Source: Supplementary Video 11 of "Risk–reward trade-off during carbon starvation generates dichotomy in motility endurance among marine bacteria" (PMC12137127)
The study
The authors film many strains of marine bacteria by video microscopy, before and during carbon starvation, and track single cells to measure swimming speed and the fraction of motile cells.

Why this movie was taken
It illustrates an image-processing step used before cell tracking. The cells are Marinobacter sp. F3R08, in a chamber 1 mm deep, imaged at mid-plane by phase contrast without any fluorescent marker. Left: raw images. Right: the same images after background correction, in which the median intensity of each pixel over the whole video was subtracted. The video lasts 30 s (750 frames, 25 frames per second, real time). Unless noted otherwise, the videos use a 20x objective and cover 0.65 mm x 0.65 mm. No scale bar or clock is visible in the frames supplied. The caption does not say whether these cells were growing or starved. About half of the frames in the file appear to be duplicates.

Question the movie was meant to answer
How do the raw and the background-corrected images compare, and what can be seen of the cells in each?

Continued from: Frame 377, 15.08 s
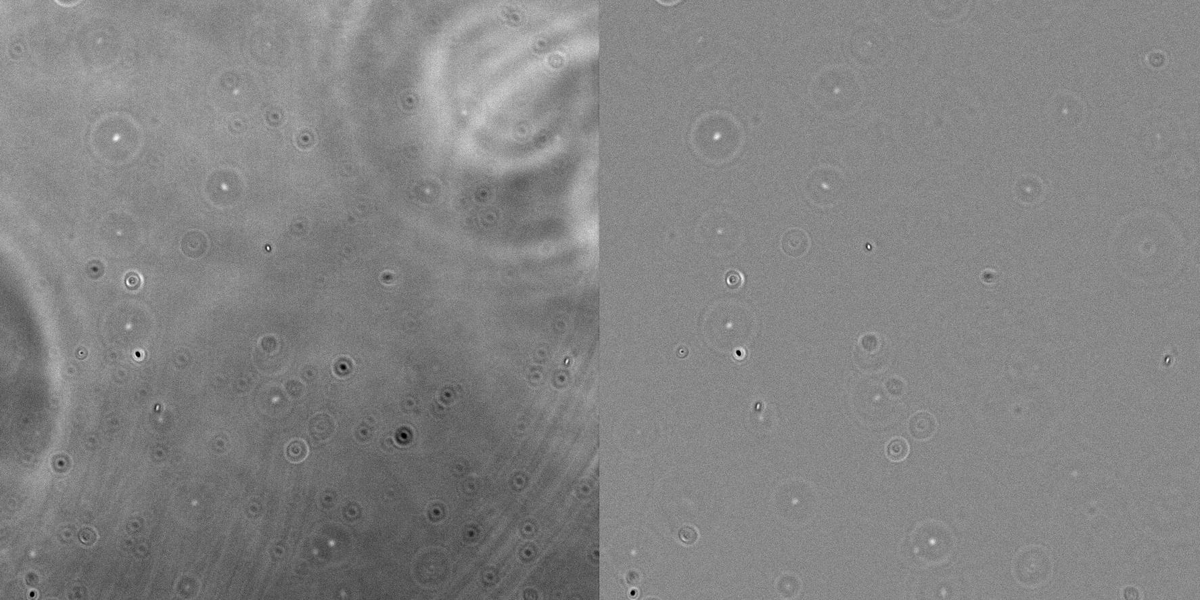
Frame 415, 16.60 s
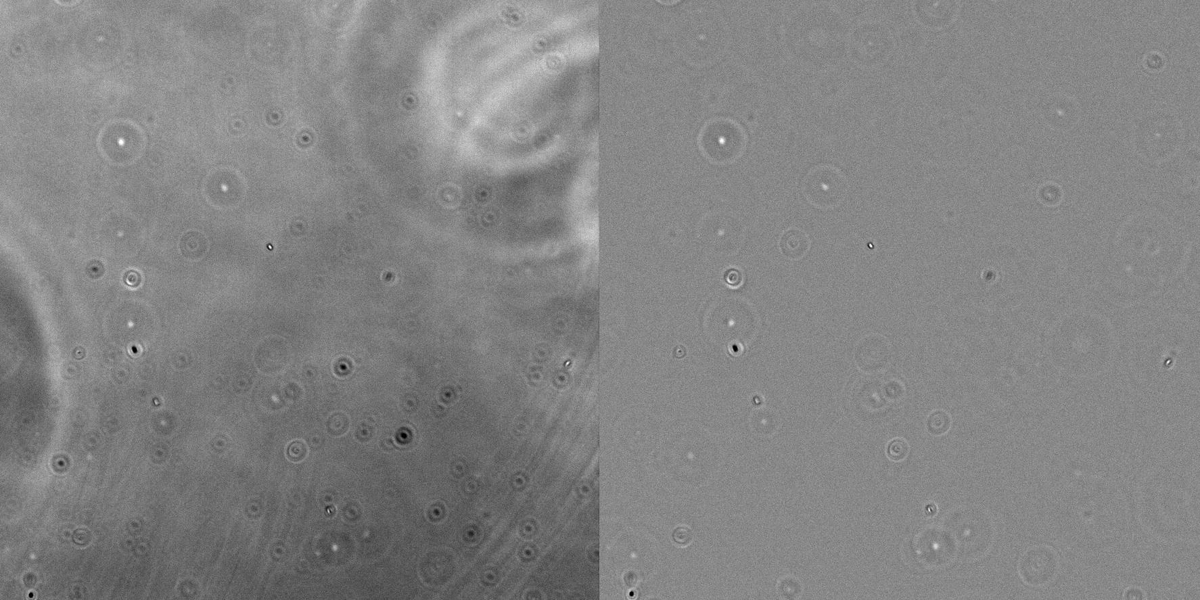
A fast swimmer runs through the focal plane without any visible pause or reversal. Probably the 130 µm/s cell from the last interval, it heads toward the lower edge for about 190 µm at 125 µm/s. A defocused ringed body becomes a compact dark rod, then regains rings, so the cell is swimming obliquely in depth at near-constant projected speed. It crosses the images of two ringed cells that stay put; the second keeps its rings while the swimmer is sharp, so they probably lie at different depths and did not meet.

The other faint runner continues toward the lower-left for roughly 140 µm at about 140 µm/s and reaches the lower edge near 16.1 s. The restarted upper-left swimmer covers about 60 µm at 40 µm/s as its rings widen and its image fades, so it is leaving focus and its projected speed understates its true one. A different ringed cell near the lower edge travels a similar distance at about 45 µm/s, which better supports an intermediate speed class.

The dark and tilting rods still creep at 4–5 µm/s; the tilting rod loses its bright, elongated image, consistent with tilt or defocus.

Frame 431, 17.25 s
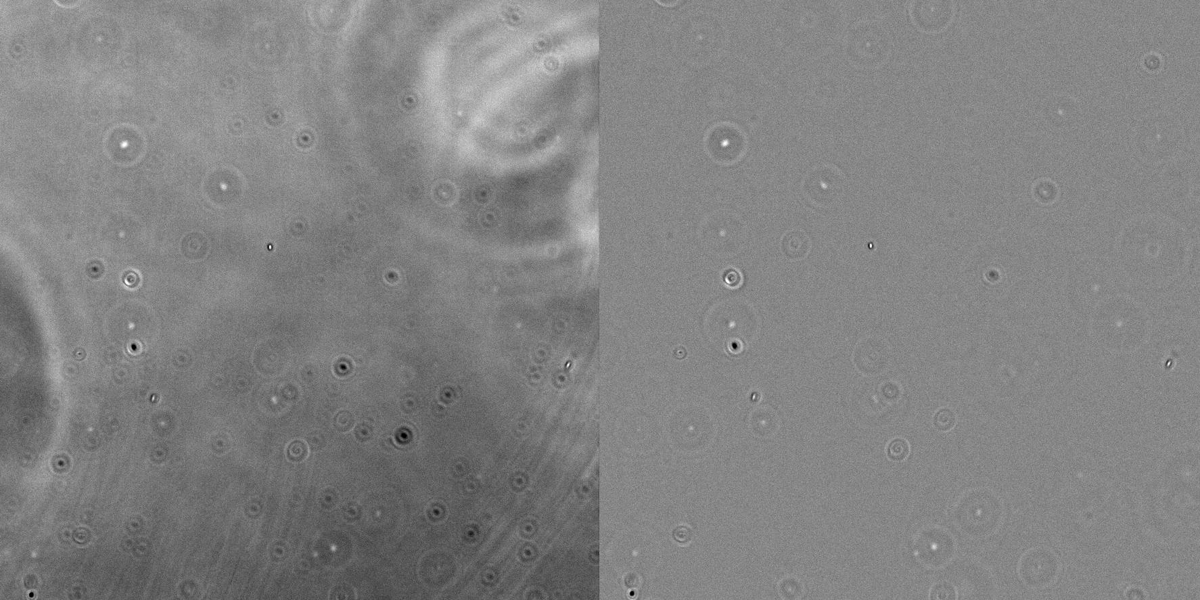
The fast swimmer keeps running and leaves the focal plane again. It heads toward the lower edge for about 90 µm at roughly 135–140 µm/s, close to its earlier speed, while its sharp body gives way to widening rings. It passes across the image of a stationary ringed cell that stays in place, so the two probably lie at different depths.

Cells swimming at intermediate speeds are now clearer. Three ringed cells travel at about 35, 50 and 75 µm/s, so motility here looks more like a range than two sharp classes. The 75 µm/s cell, in the right half, probably swims toward focus: its rings tighten and its centre brightens as it goes.

The tilting rod recovers its bright, elongated image and swings its long axis from one side to the other while creeping about 5 µm. That favours tilting over defocus for its earlier dimming. The dark rod rotates back and forth with only 2–3 µm of travel, which fits weak propulsion plus Brownian rotation. Most other cells barely move.

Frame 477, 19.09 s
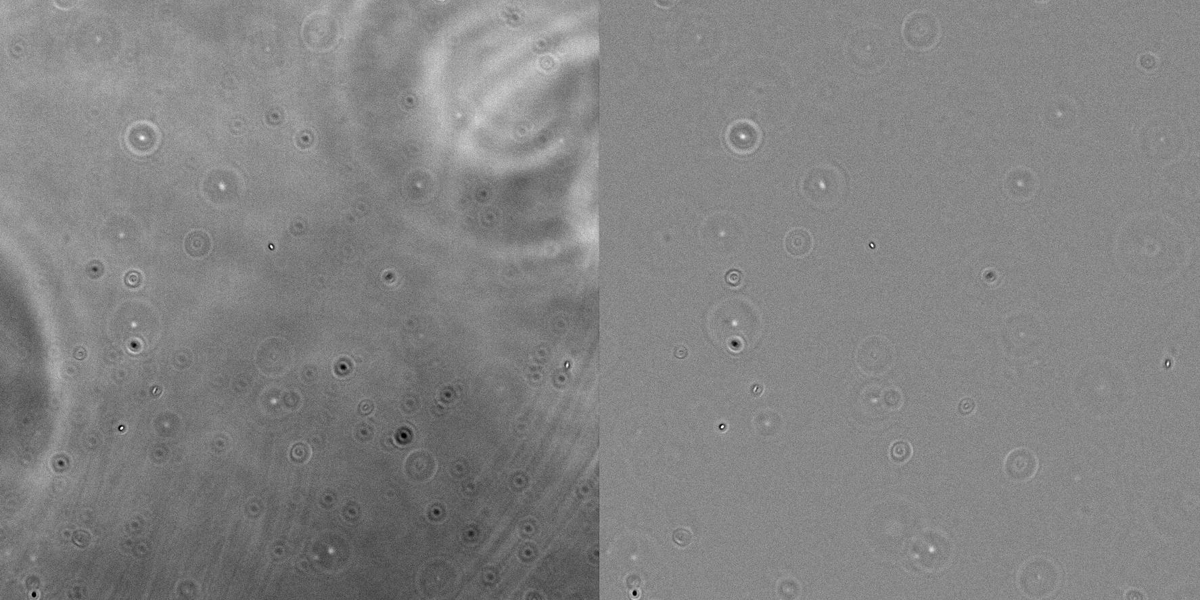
A cell in the lower left shows that swimming through depth can look like a standstill. It hardly travels until about 17.85 s, then moves about 35 µm rightward at 30 µm/s, while its broad rings tighten steadily into a compact dark body. It therefore probably swam mostly along the optical axis at first, then turned more into the image plane; sinking would be far too slow. Its projected speed understates its true speed, unlike the earlier stalled cell, whose rings hardly changed.

The intermediate speed range fills in further. A ringed cell in the lower right covers about 70 µm at 38 µm/s, nearing focus, and others move 22–28 µm in differing directions at 12–15 µm/s. The faster right-half cell runs on at about 65 µm/s and leaves by 18.77 s.

The tilting rod creeps about 8 µm at 4–5 µm/s. A sharp rod near mid-field rotates with almost no travel, as Brownian rotation would produce.

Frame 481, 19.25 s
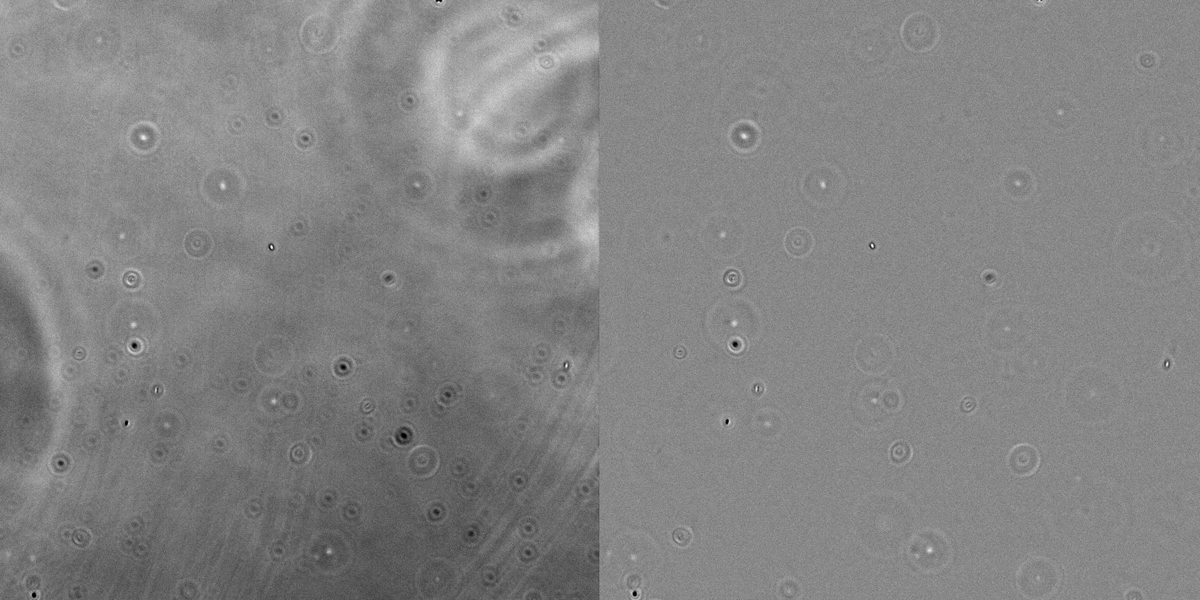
The swimmers keep running through this short interval, and motion in depth again shapes what each one looks like. The lower-left cell that recently turned into the image plane advances about 7 µm, now obliquely toward the upper right at roughly 45 µm/s. Its compact body turns pale and ringed at 19.17 s, then dark and slightly elongated by 19.21 s. It is probably crossing the focal plane while its long axis swings, as a turning swimmer would.

A strongly defocused cell in the right half moves about 16 µm leftward, near 100 µm/s. A fainter one at lower left of mid-field covers about 10 µm. The lower-right ringed cell continues at 35–40 µm/s, matching its earlier speed, so its motor drive seems steady. At the top edge, a compact dark cell comes into view near focus.

Most other cells barely move; a small rod in the lower left merely rotates toward upright, within the range of Brownian rotation.

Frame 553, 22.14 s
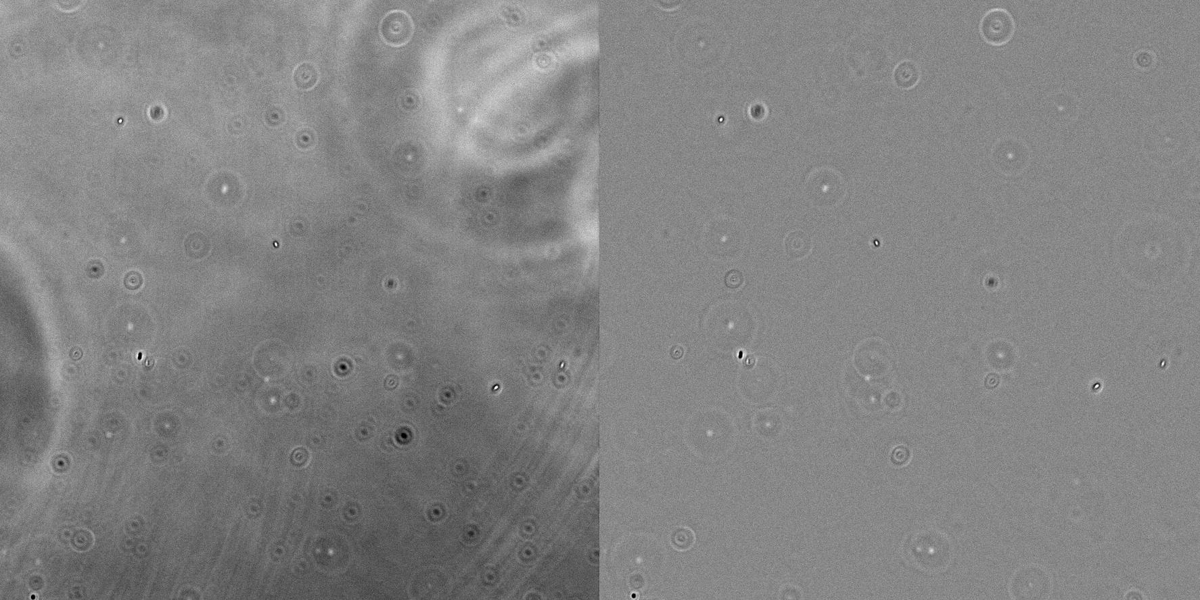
Swimmers reorient in depth as well as in the image plane. One cell enters at the left edge near focus at 20.21 s and covers about 180 µm at 90–100 µm/s, curving from rightward to mostly toward the top edge. Its rings widen until about 21.2 s, then tighten to a compact body, so it probably swam out of the focal plane and turned back.

The lower-left cell that turned earlier moves toward the upper right until about 20.2 s, then heads back roughly the way it came as its rings widen. Motor reversal or a sharp turn would both fit.

The strongly defocused 100 µm/s cell runs on leftward for about 275 µm, crossing into the left half at 95 µm/s, while a second defocused right-half cell heads the same way at only 37 µm/s with slowly tightening rings. The lower-right ringed cell holds 38 µm/s for 110 µm and comes into focus, while the top-edge cell leaves focus at about 20 µm/s.

Two small rods in the left half approach in projection from opposite directions at 5 and 10 µm/s, again against shared flow.

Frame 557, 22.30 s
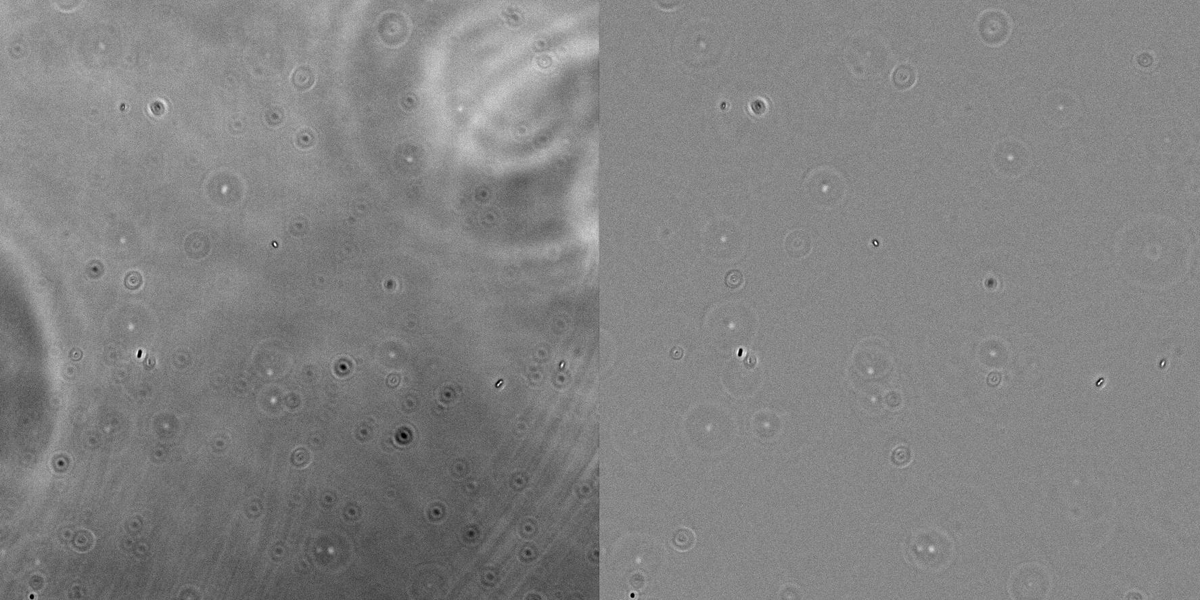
The fast left-entering cell keeps running toward the top edge, covering about 15 µm at roughly 90–100 µm/s, its earlier speed. Its bright core fades to a pale, elongated body with a darker centre, a contrast change expected as a cell crosses the focal plane, although tilting could add to it. Its near neighbour, a ringed cell, moves about 5 µm the same way; it is probably swimming at intermediate speed, since other nearby cells barely move.

The lower-right cell, now near focus, advances 5–6 µm toward the upper right, still at 35–40 µm/s. It becomes more elongated along its heading, as expected if its long axis swings into the image plane. A ringed cell in the right half moves about 8 µm leftward, so headings still differ.

The two small rods in the left half stay about 10 µm apart in projection, with too little displacement here to show whether they interact.

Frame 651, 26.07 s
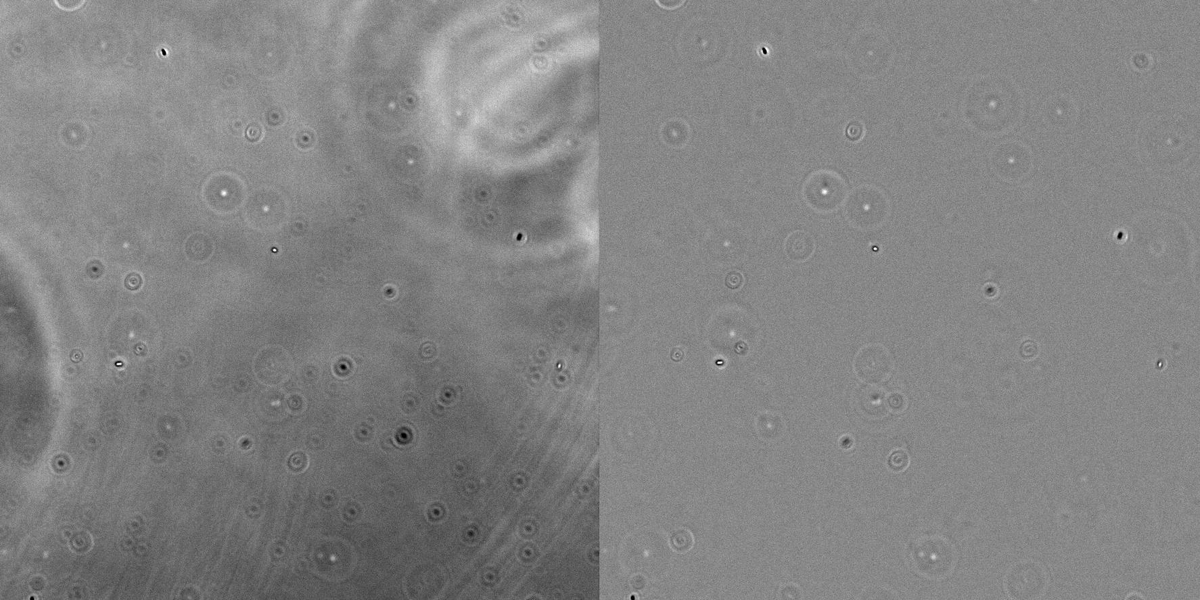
Swimmers keep a broad range of speeds, and two slow cells pass without sticking. The two small rods in the left half slide by each other around 23.5 s, about 10 µm apart in projection, and are nearly 30 µm apart by 26.07 s, keeping opposite headings at 5–6 µm/s. They may lie at slightly different depths.

The defocused runner that crossed from the right half averages about 90 µm/s on a winding path in the left half. Its rings tighten into a compact body at 24.18 s and then widen, so it crosses the focal plane while turning toward the top edge. The slower cell from the right half follows at about 50 µm/s, passing over stationary cells as its rings close into a dark body. A mid-field cell leaves its overlap with a stationary cell at up to 75 µm/s, then slows below 30 µm/s as its rings widen; turning into depth or true slowing would both fit.

The lower-right cell holds about 42 µm/s for 160 µm, in focus, bending toward the top edge. The left-entering runner's former neighbour travels 60 µm into focus, slowing below 10 µm/s, while two ringed cells move at 20 µm/s on different headings.

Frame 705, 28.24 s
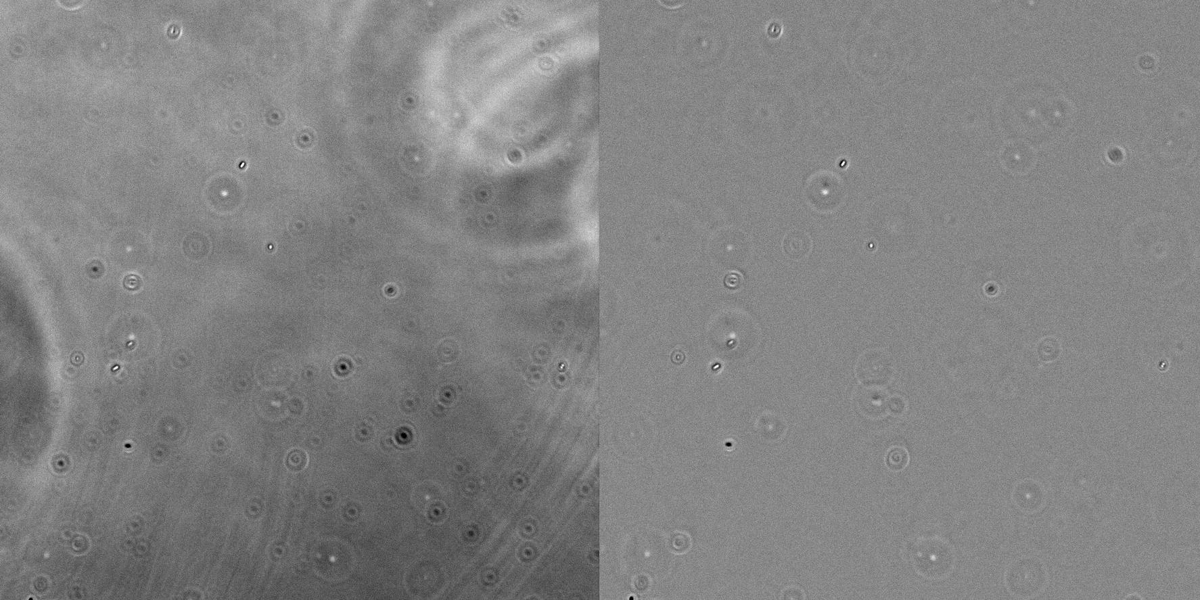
Cells near mid-plane are swimming into and out of focus while their speeds stay much as before. One in the left half, the slower cell that came from the right half, runs left for about 125 µm at 60 µm/s. Its last rings collapse into a compact dark body elongated along its heading, as expected of a rod levelling into the focal plane. The former lower-right cell holds 40 µm/s toward the top edge, then pales and regains a ring after 27.5 s, probably leaving focus.

A ringed swimmer enters at the lower edge near 26.4 s, crosses a stationary cell's image and averages about 100 µm/s. The stationary cell stays put, so they probably differ in depth. The runner that wound through the left half reaches the left edge near 27.3 s at 65–70 µm/s with widening rings.

A slow upper-left cell sharpens into a rod while advancing about 35 µm at 17 µm/s. Another ringed cell near the left edge flickers into stripes without travelling, consistent with passive tilting. Most other cells barely move.

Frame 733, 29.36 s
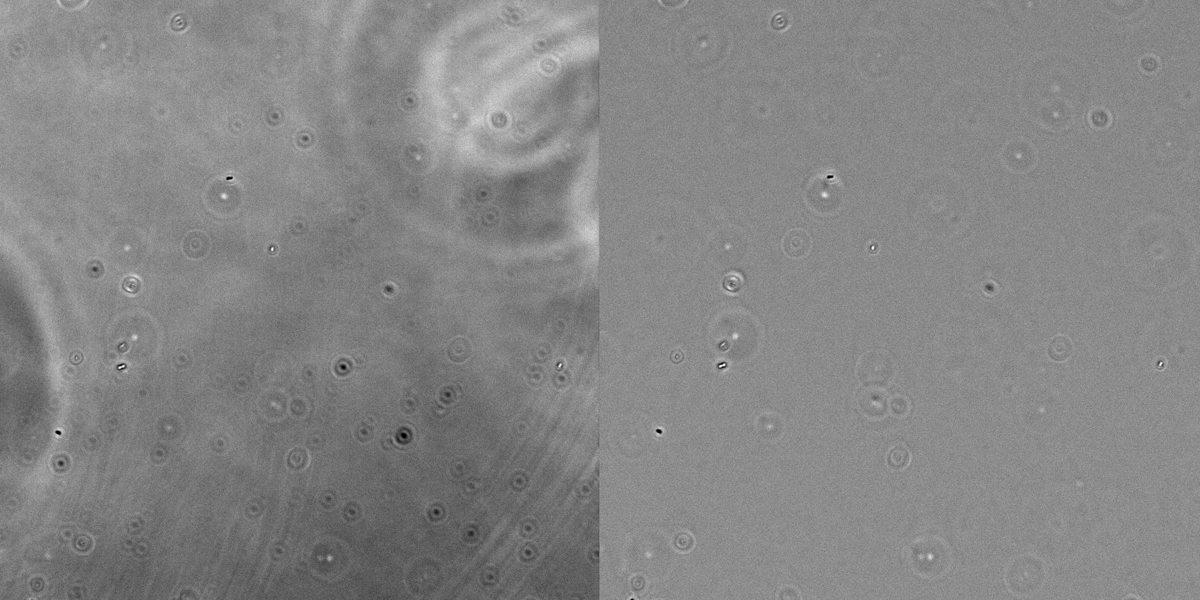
Swimmers run on at close to their earlier speeds as they change depth. The levelled-out left-half cell stays a compact dark rod for another 75 µm at nearly 70 µm/s, so it is now swimming almost within the focal plane, bending gently toward the top edge. The slow upper-left cell advances about 20 µm at 19 µm/s while its ringed, bright-centred image becomes a dark rod, as expected of a cell swimming into focus and levelling out. It overlaps the image of a stationary cell without shifting it.

The 40 µm/s cell holds its speed as its ring broadens, supporting its exit from focus. It crosses uneven background in the raw view but stays distinct after subtraction. The lower-half swimmer, probably the one at 100 µm/s, averages about 85 µm/s and fades, probably leaving focus too.

Two left-half rods creep in roughly opposite directions at 5–8 µm/s; one swings its long axis back and forth, consistent with Brownian rotation or body wobble. Most other cells barely move.

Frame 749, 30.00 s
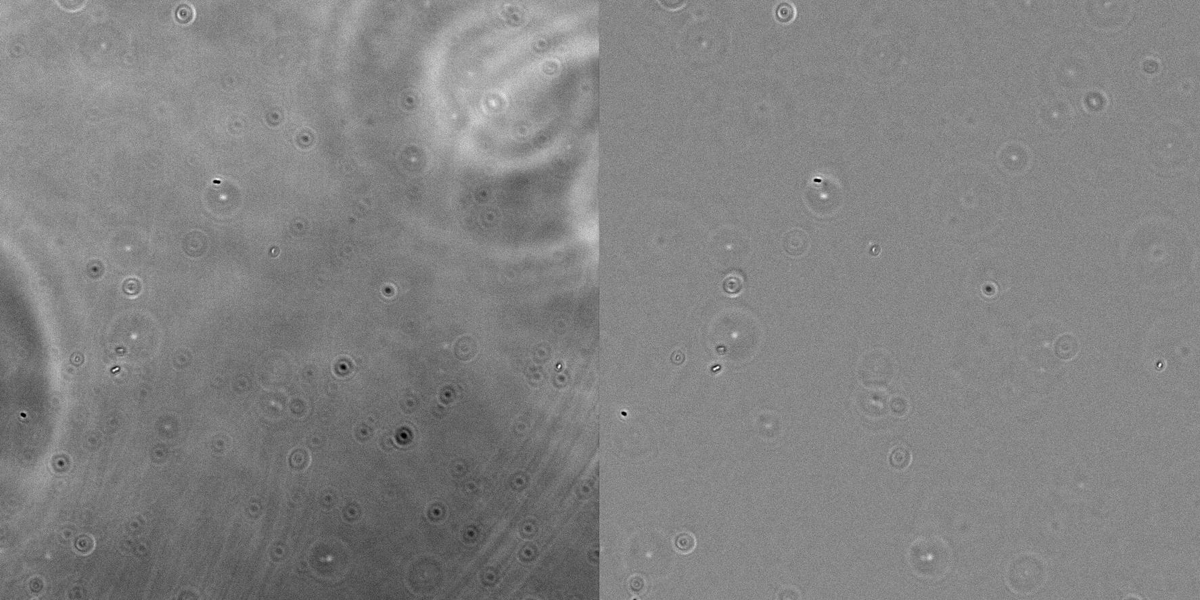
Running continues to the end, with the slower swimmers still between runners and creepers. The left-half rod covers another 44 µm at nearly 70 µm/s and stays compact and dark, so it holds its depth near mid-plane. Its body axis swings to either side while its path stays nearly straight. This fits body wobble driven by the flagellum, though the coarse sampling cannot exclude other causes. It enters a dark patch of raw background, yet stands out clearly after subtraction.

The slow upper-left rod, now level in focus, holds about 20 µm/s past the stationary cell. The 40 µm/s cell averages only about 30 µm/s, so it may be pitching into depth or slowing. Two creeping rods move just a few micrometres.

Across the video, subtraction removed fixed rings and shading but kept runners, creepers and tumbling cells. Runners keep their full contrast, while a very slow cell can dim by up to a quarter where it lingers and leave a faint dark ghost. Subtraction therefore isolates changing cells; only tracking can show which swim. Nothing here reveals whether they were growing or starved.

